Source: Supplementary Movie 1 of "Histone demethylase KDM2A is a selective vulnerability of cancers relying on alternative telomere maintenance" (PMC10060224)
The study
The authors use CRISPR to look for chromatin regulators needed by human cells that maintain telomeres by recombination (alternative lengthening of telomeres, ALT) rather than by telomerase. They test what the histone demethylase KDM2A does in such cells, including during cell division.

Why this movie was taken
It is the control for live imaging of mitosis. The cells are ALT#1, an ALT-immortalised line from ATRX-depleted, large T-transformed IMR90 human lung fibroblasts, carrying a non-targeting guide RNA (sgCtrl). GFP-H2B (green) labels chromatin; it is overlaid on a grey transmitted-light image of the cells. Cells were held in G2 with thymidine and then the CDK1 inhibitor Ro-3306, and released by washout before imaging. One field; the yellow dashed square is the authors' mark for the mitotic event(s). Methods state 5 min intervals for 8 h; the file has more distinct frames than this predicts, so the frame spacing in the file is unsure. The printed clock (red) runs from 0 to about 7 h 46 min. Scale bar 100 µm.

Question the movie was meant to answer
What happens to the chromatin and the cells during mitosis after release from the G2 block, and what is the outcome?

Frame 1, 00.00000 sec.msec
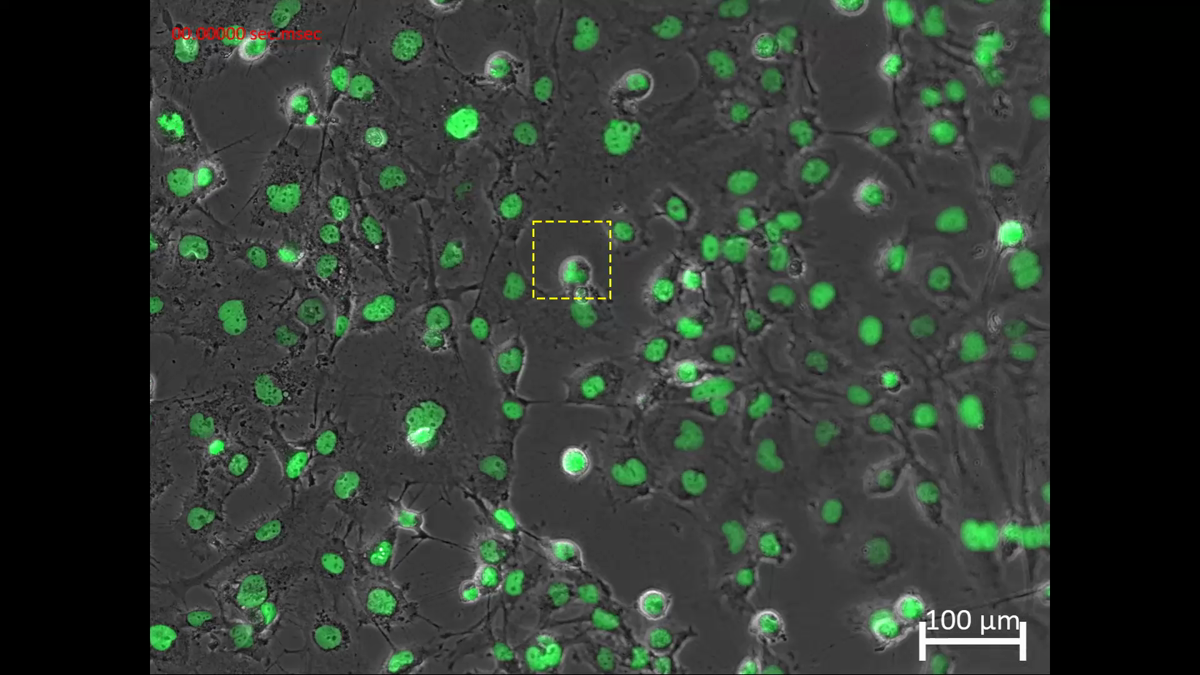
These are ALT-immortalised human lung fibroblasts, which lack telomerase and rebuild telomeres by recombination, copying one telomere from another. GFP-H2B sits in their nucleosomes, so the signal reports where chromatin is and how tightly it is packed. Ro-3306 blocks CDK1, the kinase that drives condensin loading, lamina disassembly, spindle assembly and cell rounding. Washing it out should let G2 cells enter mitosis fairly synchronously, after which APC/C must trigger sister separation, cytokinesis and rebuilding of the nuclei. This non-targeting control sets the baseline for how faithfully ALT cells do this with KDM2A present.

At clock zero most cells are still in interphase: they are spread and adherent, with smooth-edged nuclei in which darker spots, probably nucleoli, remain. Nuclei vary widely in size and several are lobed, suggesting uneven ploidy or earlier faulty divisions, as expected of large T-transformed ALT cells. A scattered minority has rounded up and refracts strongly, including the cell in the authors' square, whose chromatin is still one compact mass with no resolved metaphase plate. Early mitotic entry is the likely reading for that cell, but rounding alone also fits loose or dying cells, and some small, very bright chromatin masses elsewhere may be pyknotic. What the chromatin does next will decide.

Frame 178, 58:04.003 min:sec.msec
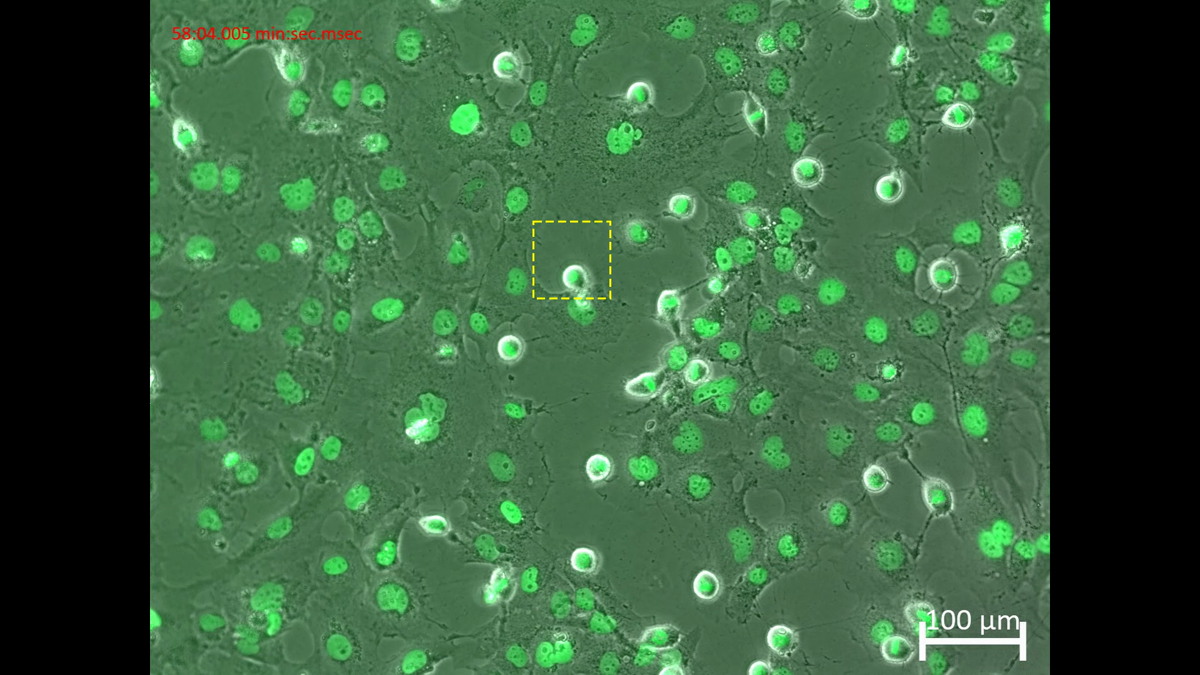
With CDK1 freed from Ro-3306, a wave of mitotic entry is probably running through the culture. Over this hour many spread cells pull in their edges and become refractile spheres, each with one condensed H2B mass. One elongated cell below the square goes from a tapered, tethered shape to a sphere within about half an hour, leaving thin strands on the substrate. A neighbour is still drawing in its long tail, so entry is staggered. In other cells, CDK1 drives this by loosening focal adhesions and, through Ect2 and RhoA, stiffening the actomyosin cortex, giving the spindle room.

The squared cell rounds fully by about 20 min and keeps a single compact chromatin mass, favouring prometaphase or metaphase, though no plate is clearly resolved. I see no clear anaphase, so APC/C has probably not yet fired. Most neighbours stay flat with nucleoli intact, presumably outside G2 or not yet committed. The background haze rises abruptly, so H2B brightness cannot be compared across the interval.

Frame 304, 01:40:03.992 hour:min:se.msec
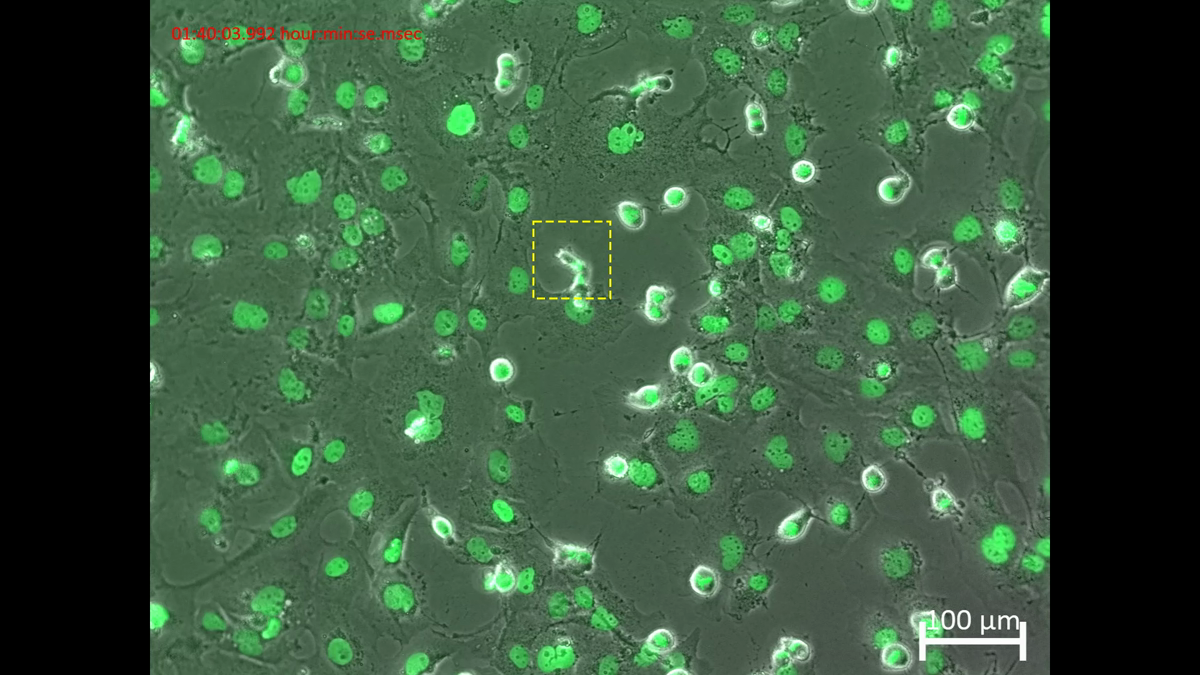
APC/C has now probably fired in many of the rounded cells, destroying securin and cyclin B so that sisters separate and CDK1 falls, allowing furrowing and re-adhesion. The squared cell stays round with one chromatin mass until about 1:26, shows two H2B masses from about 1:32, and by 1:40 is drawn out with processes re-gripping the substrate. Its abrupt change after more than an hour of rounding supports the earlier prometaphase or metaphase reading and fits release of a satisfied spindle checkpoint. No clear H2B strand joins its halves, though a lagging chromosome or fine bridge would be missed.

Exits are staggered: a cell near the top separates two H2B masses by about 1:12 and respreads, while several others are paired or pinched at 1:40. Entry continues too. A flatter cell beside the square is round by 1:30. At the right edge two touching nuclei, each smooth with nucleoli at 1:00, condense and become one chromatin mass by about 1:36 as a single cell contracts around both. This is probably a binucleate cell entering mitosis with a doubled genome. Some spheres have not divided; one below the square shrinks and grows a rough edge, possibly blebbing in late mitosis or dying.

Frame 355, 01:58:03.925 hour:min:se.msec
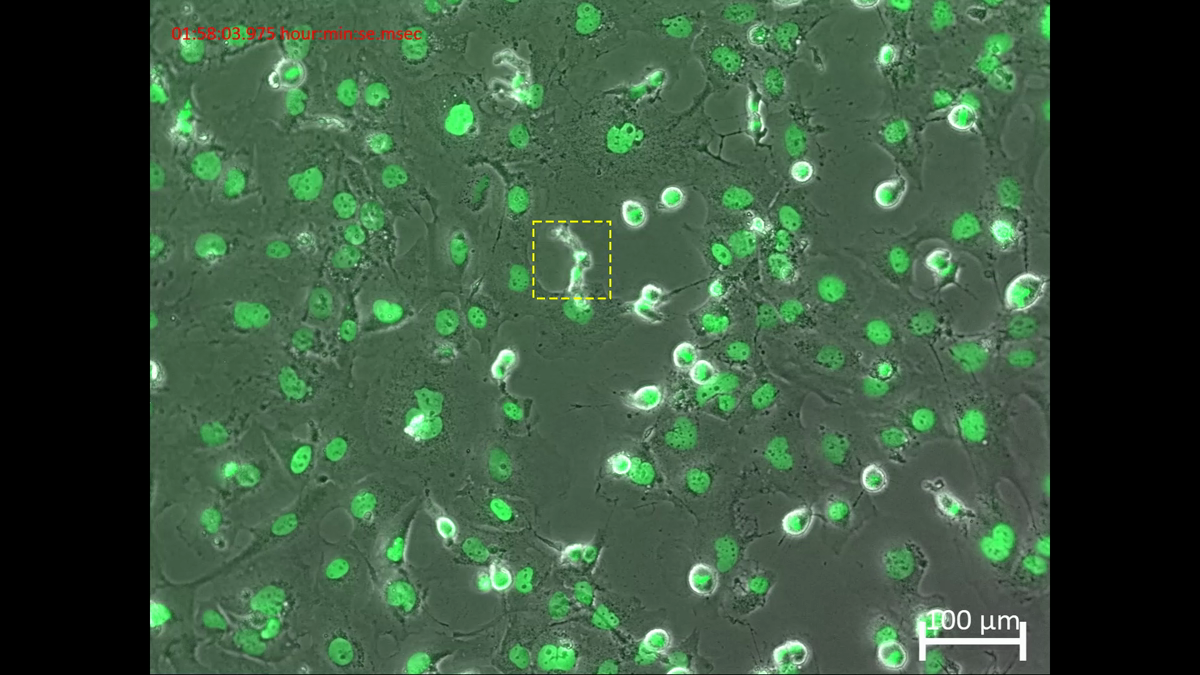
Low CDK1 after APC/C activation is probably now letting divided cells rebuild adhesions and daughter nuclei. The squared cell's progeny lengthen and flatten, with the far process spreading. Their two compact H2B masses remain close together, so sisters have segregated into two groups, but neither nuclear re-formation nor abscission can be judged. The two-lobed cell just below and beside the square resolves into two rounded daughters within minutes, each with chromatin, then they lose roundness and extend processes. Two pairs toward the top also flatten, one through a ruffled, blebby stage. Division is thus quick and respreading slower, as actomyosin relaxes and focal adhesions re-form.

A sphere below the square holds one chromatin mass until the last few minutes, then abruptly becomes two-lobed, consistent with anaphase and furrowing. Several other spheres, including two beside the square, still show single masses, so the spindle checkpoint may be restraining APC/C there, though rounding alone does not prove mitosis. Most flat cells remain in interphase.

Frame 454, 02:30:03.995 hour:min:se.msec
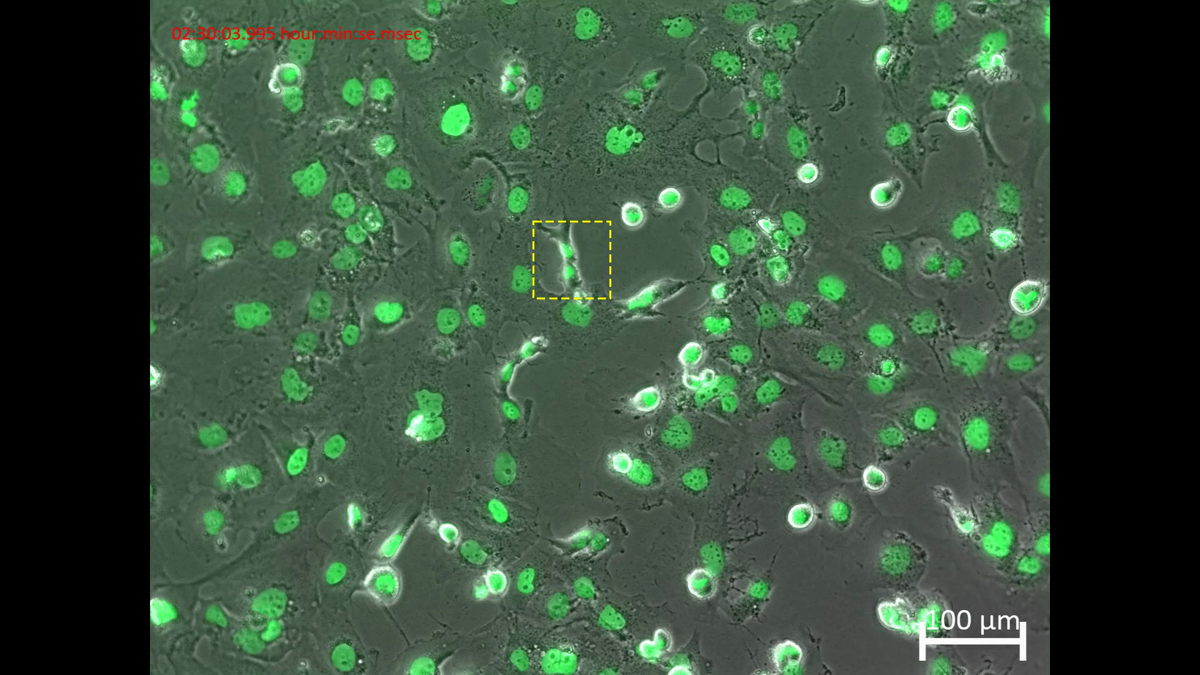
Mitotic exit is now reaching nuclear rebuilding in the earliest dividers. Several pairs toward the top and right flatten into low-contrast cells with two separate, dimmer, smoother H2B bodies. This fits chromatin decondensing inside new envelopes as phosphatases reverse CDK1 phosphorylation, though the envelope itself is unlabelled. The squared cell's daughters thin and stretch, but their two compact H2B masses stay about 20 µm apart, so abscission remains unresolved.

The sphere below the square confirms the anaphase reading: it becomes two rounded daughters within minutes, then an elongated pair with H2B masses nearly 30 µm apart. APC/C has probably also fired in one of two stacked spheres to the lower right of the square, which becomes two small refractile bodies with H2B by about 2:20. The pair beside the square respreads as a spindle in which I see only one elongated mass; overlapping nuclei are likely, but furrow regression or fusion cannot be excluded.

Entry also continues: a flat cell at lower left with one large nucleus rounds after about 2:15 as its H2B shrinks into irregular, brighter chromatin, probably prometaphase. Two spheres near the square still hold single masses, consistent with prolonged checkpoint arrest or non-mitotic rounding.

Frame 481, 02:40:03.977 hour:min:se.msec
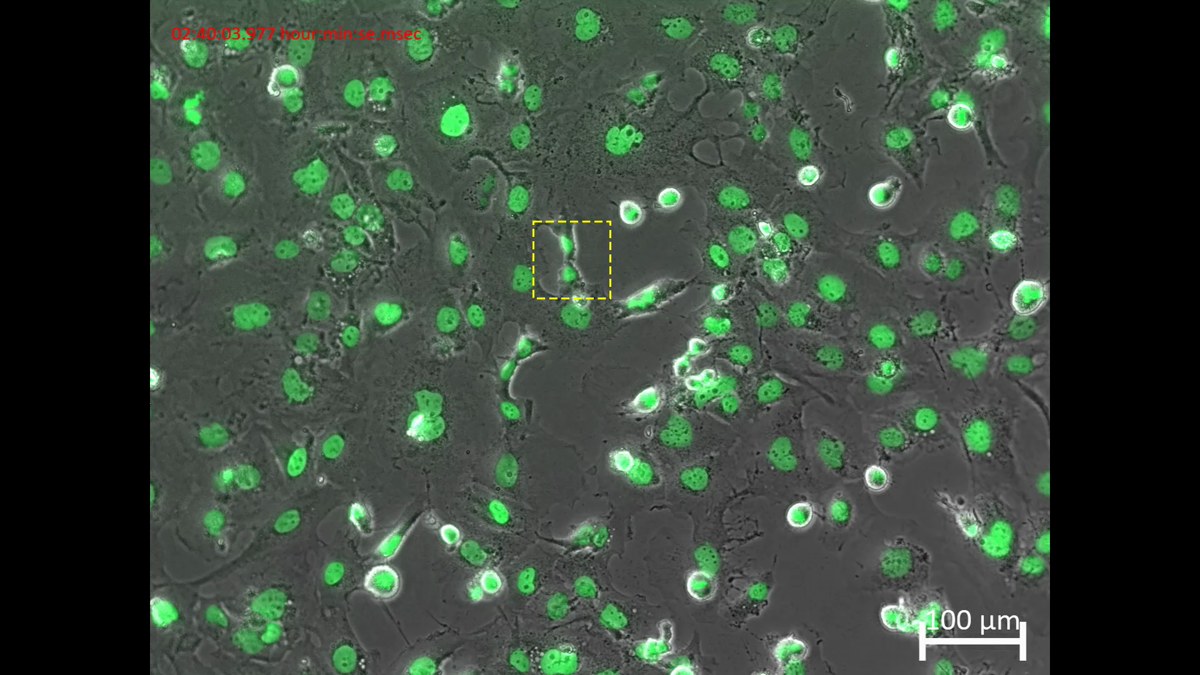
The squared cell's daughters are now pulling apart, probably by crawling in opposite directions as their adhesions strengthen. Their H2B masses move from about 20 to about 30 µm apart, and the cytoplasm between them narrows to a thin waist. This makes furrow regression unlikely, though a midbody or fine chromatin thread would not be resolved, so abscission remains open.

APC/C has probably fired in another cell: a sphere with one H2B mass to the lower right of the square becomes two-lobed within minutes and then separates into two small refractile bodies, consistent with anaphase and furrowing. The late entrant at lower left finishes rounding, and its chromatin becomes more compact, supporting prometaphase. A large sphere at the right edge still has irregular, lobed chromatin and no clear plate.

The two spheres beside the square keep single masses, so arrest versus non-mitotic rounding is still undecided. In the respread spindle-shaped cell the H2B is now notched into a bar and a rounder body, favouring two touching daughter nuclei over one fused one. Most flat cells remain in interphase.

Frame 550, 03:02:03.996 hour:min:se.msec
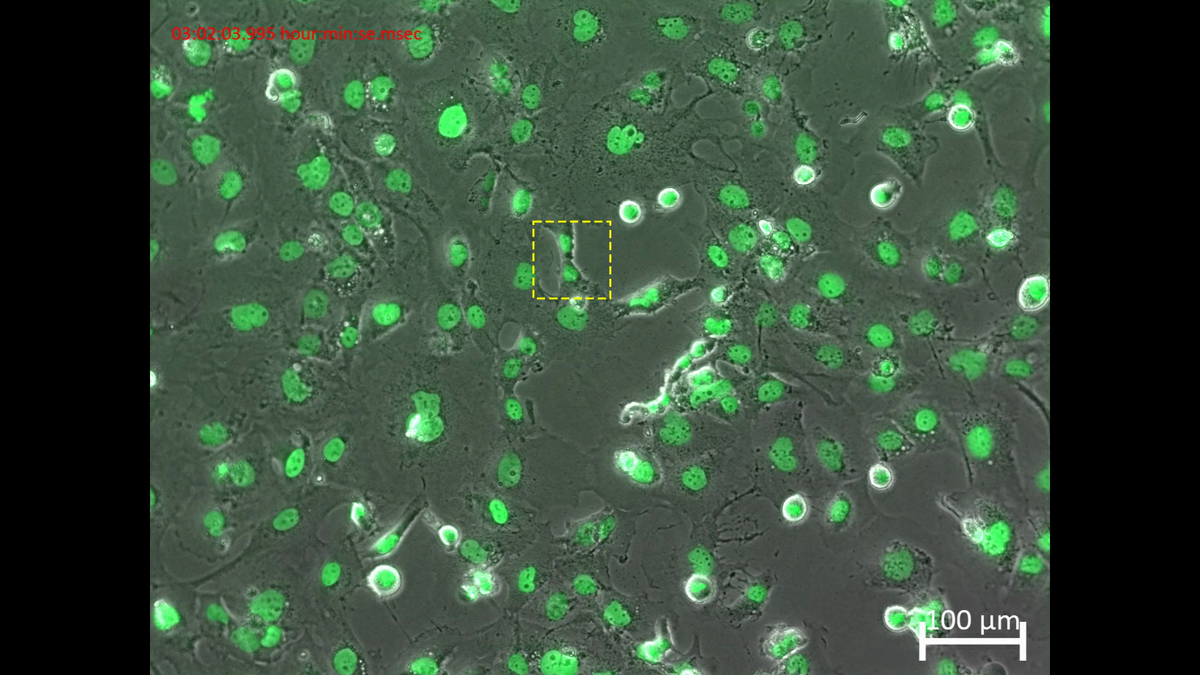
Mitotic exit continues: the daughters of the sphere below the square are now rebuilding interphase nuclei and adhesions. They lose their refractile edges and flatten, and their two H2B bodies become rounder and dimmer, as expected when chromatin decondenses, with CDK1 activity low. The squared cell's daughters hold at about 30 µm separation and stay joined by a thin waist, so their outward movement has paused and abscission remains unproven.

To the lower right, a second rounded cell lengthens at about 2:42 and has two H2B bodies by 2:46, consistent with anaphase. Its daughters stretch end to end with those of the sphere that divided just before. The refractile chain is therefore probably two sister pairs respreading and meeting, with four H2B bodies along it.

A sphere near the bottom cleaves at about 2:42 to 2:46 into two H2B-bearing lobes, then blebs into a ragged cluster with a small cell that already sat beside it. Cortical blebbing after cytokinesis fits the cleft; death of one partner remains possible.

Another sphere holds a bar-like chromatin mass, plausibly a metaphase plate awaiting APC/C. The two spheres beside the square remain undivided. The spindle-shaped cell's mass stays bilobed, favouring two touching nuclei.

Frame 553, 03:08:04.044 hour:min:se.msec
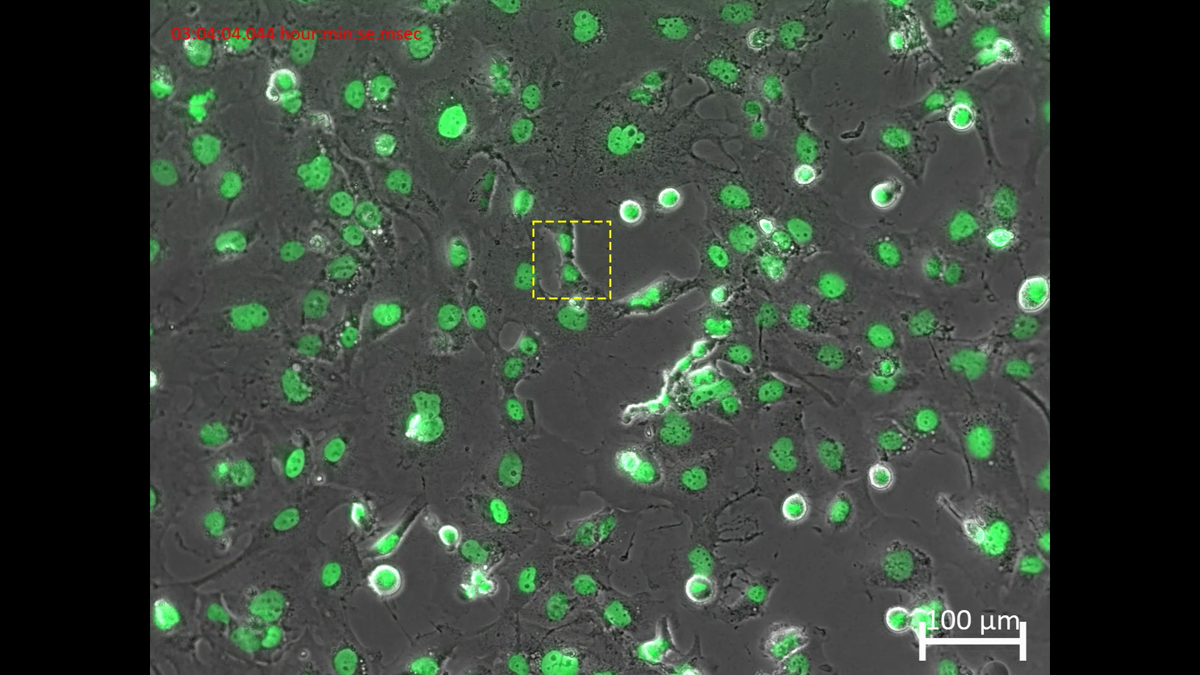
No cell visibly enters or leaves mitosis in this interval, which the printed clock puts at only about two minutes (03:02 to 03:04). The rounded cells, including the two beside the square, keep single H2B masses with no new cleft. Any that are truly mitotic have therefore probably not yet triggered APC/C, while arrested or non-mitotic spheres would look the same.

The squared cell's daughters keep their spacing and thin waist, so they neither regress nor visibly separate, and abscission remains open. The ragged cluster near the bottom still shifts its outline around small H2B pieces. That shows an active cortex but does not separate post-cytokinetic blebbing from apoptosis. Flat neighbours keep nucleolus-like dark spots, consistent with interphase. The background haze drops, so slight H2B dimming should not be read as decondensation.

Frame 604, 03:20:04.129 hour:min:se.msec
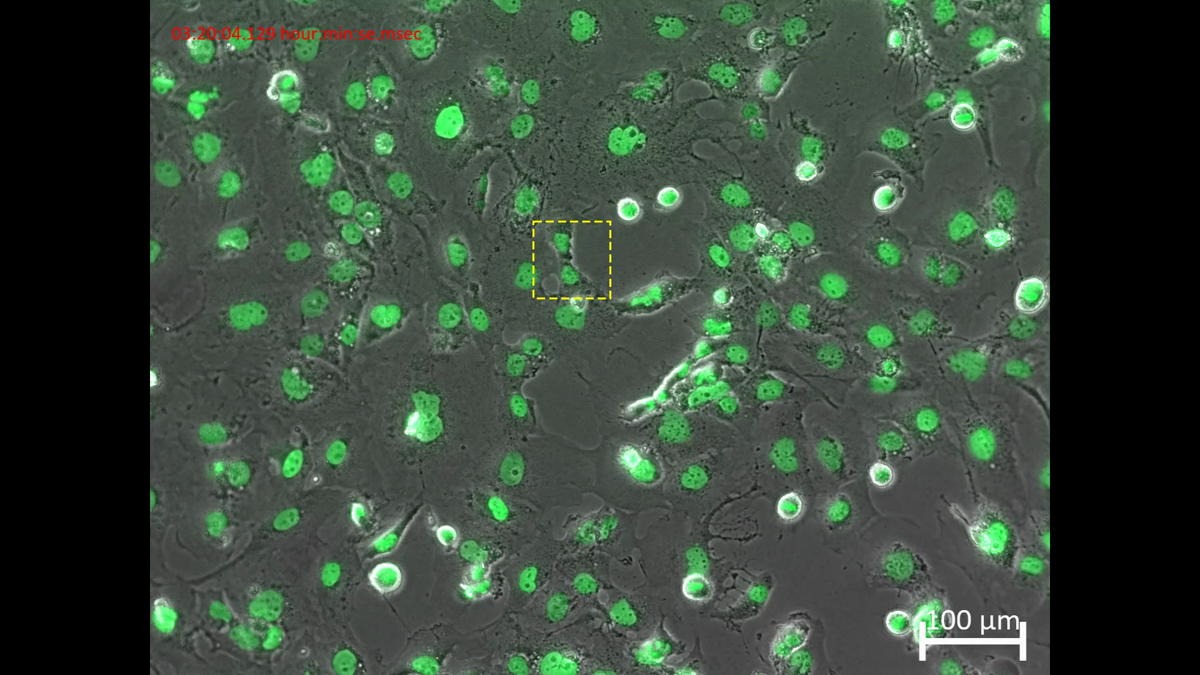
The squared cell's daughters are settling into interphase-like form, with falling CDK1 activity probably letting chromatin decondense while focal adhesions and flat lamellae rebuild. Over about 16 minutes (03:04 to 03:20), their H2B masses broaden and round at roughly 30 µm apart and the refractile edges fade. The gap beside them shrinks to a small hole as lamellae spread into it. The waist persists, so abscission is still unproven, but each daughter keeps one H2B mass and regression looks less likely still.

Just up and to the left, a cell with a compact nucleus flattens and its nucleus widens to show dark spots, probably from spreading rather than proven mitotic exit. Near the top right, a flat cell pulls in and becomes refractile late in the interval, possibly a new mitotic entrant.

The two spheres beside the square stay single-massed, now hours after release, which increasingly favours prolonged arrest or non-mitotic rounding. The ragged cluster near the bottom draws out lengthwise without resolving its fate.

